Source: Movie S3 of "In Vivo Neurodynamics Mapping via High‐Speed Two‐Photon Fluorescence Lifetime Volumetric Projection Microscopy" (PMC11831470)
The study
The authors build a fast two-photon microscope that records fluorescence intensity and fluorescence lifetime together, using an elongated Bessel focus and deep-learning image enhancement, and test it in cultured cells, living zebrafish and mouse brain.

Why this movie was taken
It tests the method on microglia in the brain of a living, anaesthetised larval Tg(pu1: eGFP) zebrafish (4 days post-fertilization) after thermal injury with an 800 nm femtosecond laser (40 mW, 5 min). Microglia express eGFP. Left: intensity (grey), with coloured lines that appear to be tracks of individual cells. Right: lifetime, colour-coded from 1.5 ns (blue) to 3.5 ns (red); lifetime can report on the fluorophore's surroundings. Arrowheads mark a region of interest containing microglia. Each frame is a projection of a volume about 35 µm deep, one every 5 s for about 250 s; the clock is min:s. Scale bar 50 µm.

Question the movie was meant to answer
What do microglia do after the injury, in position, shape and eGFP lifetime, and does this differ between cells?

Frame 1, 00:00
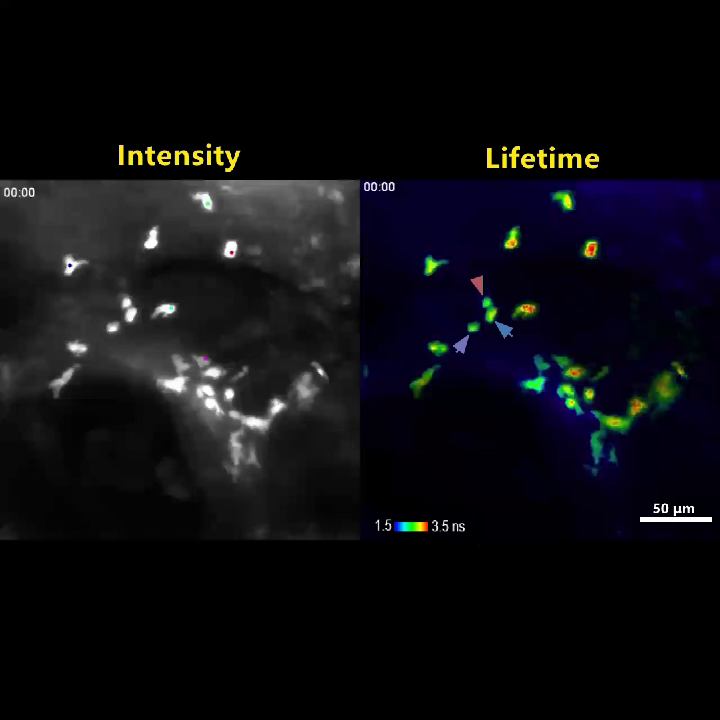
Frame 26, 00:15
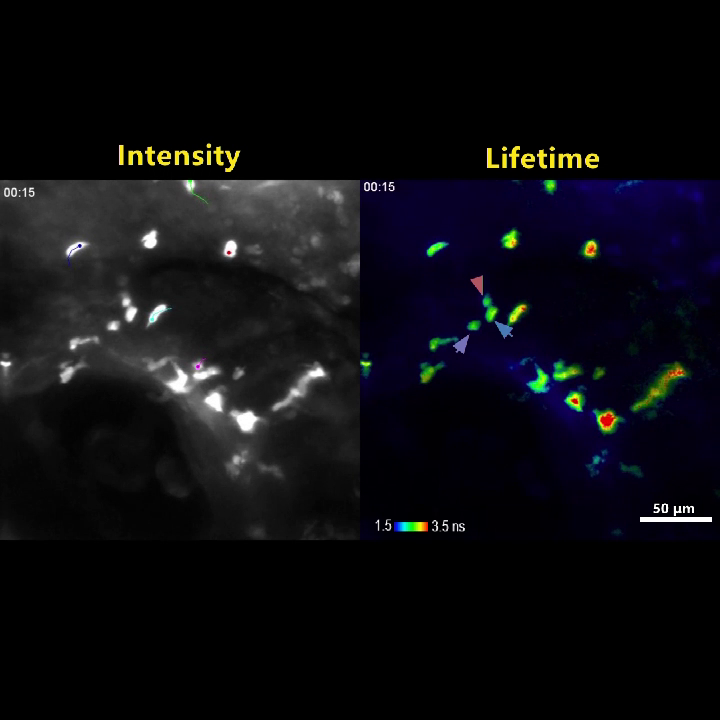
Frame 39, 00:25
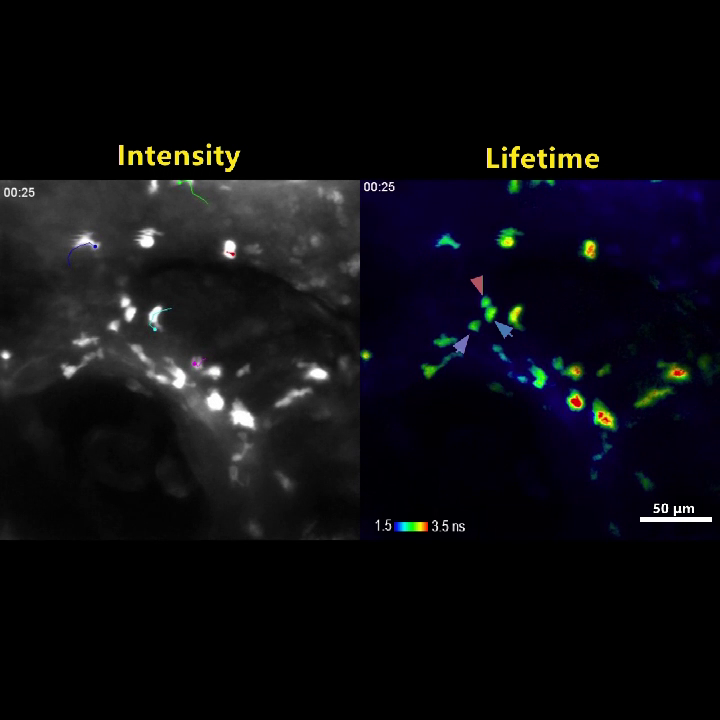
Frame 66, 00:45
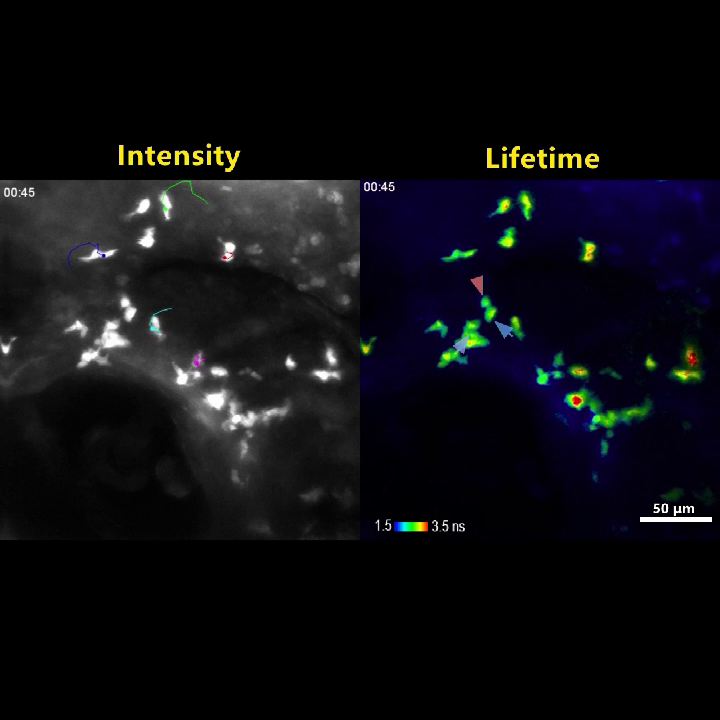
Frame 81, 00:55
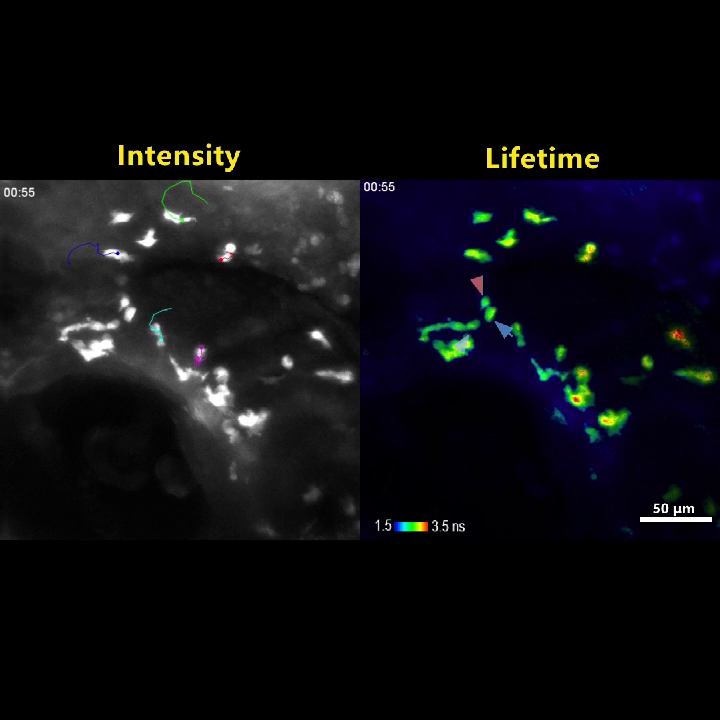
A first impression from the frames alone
Labelled cells travel at speeds far above those cited for microglia or neutrophils. Frames: on the movie's clock the U-turn cell covers up to about 10 µm per 5 s and shifts about 140 µm net, the former crescent about 115 µm, and cells remodel completely in 5-10 s. Prior work cited in the notes: about 0.18 µm/s for microglial processes moving toward a laser injury and about 4 µm/min for neutrophils on the larval heart. Inference: the printed clock may be compressed, with gaps between volumes, or some cells may be carried by fluid or be another myeloid type. The uninjured larva on the same stated clock is much quieter, so a wrong clock common to both movies would not by itself explain the difference between them. The timing matters for every rate in the paper.

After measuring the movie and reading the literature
Injured-fish immune cells move implausibly fast
By the movie's own labels, two of five tracked fluorescent cells near a larval zebrafish eye travel at 50-70 µm per minute along their paths, about ten times the rates I found in print; no acquisition timestamps are available, so a wrong clock is my leading guess but is not shown.

The cause of these speeds cannot be tested from the files: no timestamps exist and no internal clock was measured. What is seen is the displacement.

Green-labelled myeloid cells in the one heat-injured larva move far between pictures. The video holds 50 volumes stamped 5 s apart. Of five cells whose tracks the authors drew, two are fast: the U-turn cell at 68 µm/min along its path and the former crescent at 50. Over 30 s the medians are 50 and 34 µm/min. The red cell manages 27 along its path and 5 net, and the cyan cell hardly shifts. The U-turn track is lost for about 15 s and later passes through another cell, so its full length rests on the authors' linking; the crescent's does not. Tissue in the same frames is still, and the pictures diverge smoothly, so drift and splicing are unlikely.

The two fast cells exceed the printed values I could read: 0.18 µm/s for zebrafish microglial processes near a laser injury, and 4.3 and 2.1 µm/min for neutrophils and macrophages on the injured larval heart. My searches may have missed faster leukocytes.

Evidence on the clock is mixed. In the uninjured larva one thin process appears to lengthen by 14-17 µm within a single 5 s step, read by eye, which would suggest a clock error common to both movies. But my automated front measurement gives only 6.2 µm at that step, and that larva's overlap per volume is 0.97 against 0.79 here. The first reader's point stands: a clock error shared by both movies would not explain the difference. The larvae also differ in age, and cell type is unmarked.

Length labels are shown to be inconsistent in both zebrafish movies: the bars imply fields of 250 and 500 µm, where Fig. 4A and the text imply about 200 and 400 µm. Correcting this lowers speeds by a fifth, not enough to make them ordinary.

The paper states 0.2 frames per second throughout, and its raster time fits 5 s; this speaks against a wrong clock. It draws trajectories but gives no speeds in the passages read.

I hold a compressed clock as the leading guess at about 50%, real fast crawling at about 25%, and linking or dot placement at about 15%. pu.1 marks several myeloid cell types (established knowledge), so calling the cells microglia is also untested. Rates from this movie should not be used until timestamps and pixel size are checked.

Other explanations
1. Clock right, and some heat-injured myeloid cells really crawl at about 30-55 µm/min: about 25%. For: consistent 0.2 fps; a 5 s raster fits; S2 is quiet on the same stated clock. Against: about tenfold above printed rates; one injured larva only; cell type unmarked.
2. Clock right, speeds inflated by linking different cells or by dots on moving tips: about 15%. For: green gap and contact with red; path far exceeds net (blue 206 versus 117 µm). Against: blue is continuous; 30-s chords are still 34-50 µm/min; overlap falls fast without tracks.
3. Cells carried by fluid or vessel flow: about 5%. Against: reversals, differing directions, crawling shapes. No vessel marker, so not excluded for the faint green stretch at 100-120 s.
4. Drift, splicing, or network-made shapes: about 5%. Against: still background, smooth similarity with lag. S3 is shown only after network enhancement, so fine shape changes cannot be checked against raw data.

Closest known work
Nearest: PMC11487088 (opened, passages): larval zebrafish microglia after laser injury; processes move at 0.18 µm/s (about 11 µm/min) and recoil at 52 µm/min when severed; its model sets microglial migration at 1 µm/min. Same organism and similar injury; left as different here: 2 whole cells apparently at 50-68 µm/min path.
PMC7604347 (opened, passages): neutrophils 4.3 and macrophages 2.1 µm/min on the injured larval heart; different tissue.
PMC3413999 (opened, passages): population drift 0.11-0.95 µm/min, not single-cell speed.
PMC7917198, PMC8298094, PMC9386030 (opened, passages): leukocyte tracking, no usable speed numbers returned. Faster published leukocytes may exist that my searches missed.
PMC9266167 (not opened): laser injury of the tectum.
Nothing is claimed as new biology.

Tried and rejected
- Drift, duplicated or shuffled volumes, one hidden splice: not found. A one-volume dip in S2 overlap at vol 39-40 (IoU 0.87 versus about 0.94) could be an uneven gap or real activity; undecided.
- S2 as proof of a shared wrong clock: weakened. The by-eye 14-17 µm step (1 process) is not matched by the automated measure (6.2 µm).
- Motion blur as a clock: abandoned, a slow raster exposes each cell briefly (inference). Jagged edges on two cells at 25-35 s: origin undetermined.
- Heartbeat or blood flow as a clock: no usable signal noticed; not measured.
- S2 against S3 in pixels: misleading, S2 is shown at half the magnification; redone in µm. Front advance then differs only about twofold (median 7.8 versus 4.2 µm per volume), less than overlap suggests; both include pixel and brightness noise.
- Side finding: the left 56 px of the S2 panel mirror about x = 28 px (r = 0.96-0.98), left out of the S2 measurements of overlap and front advance.

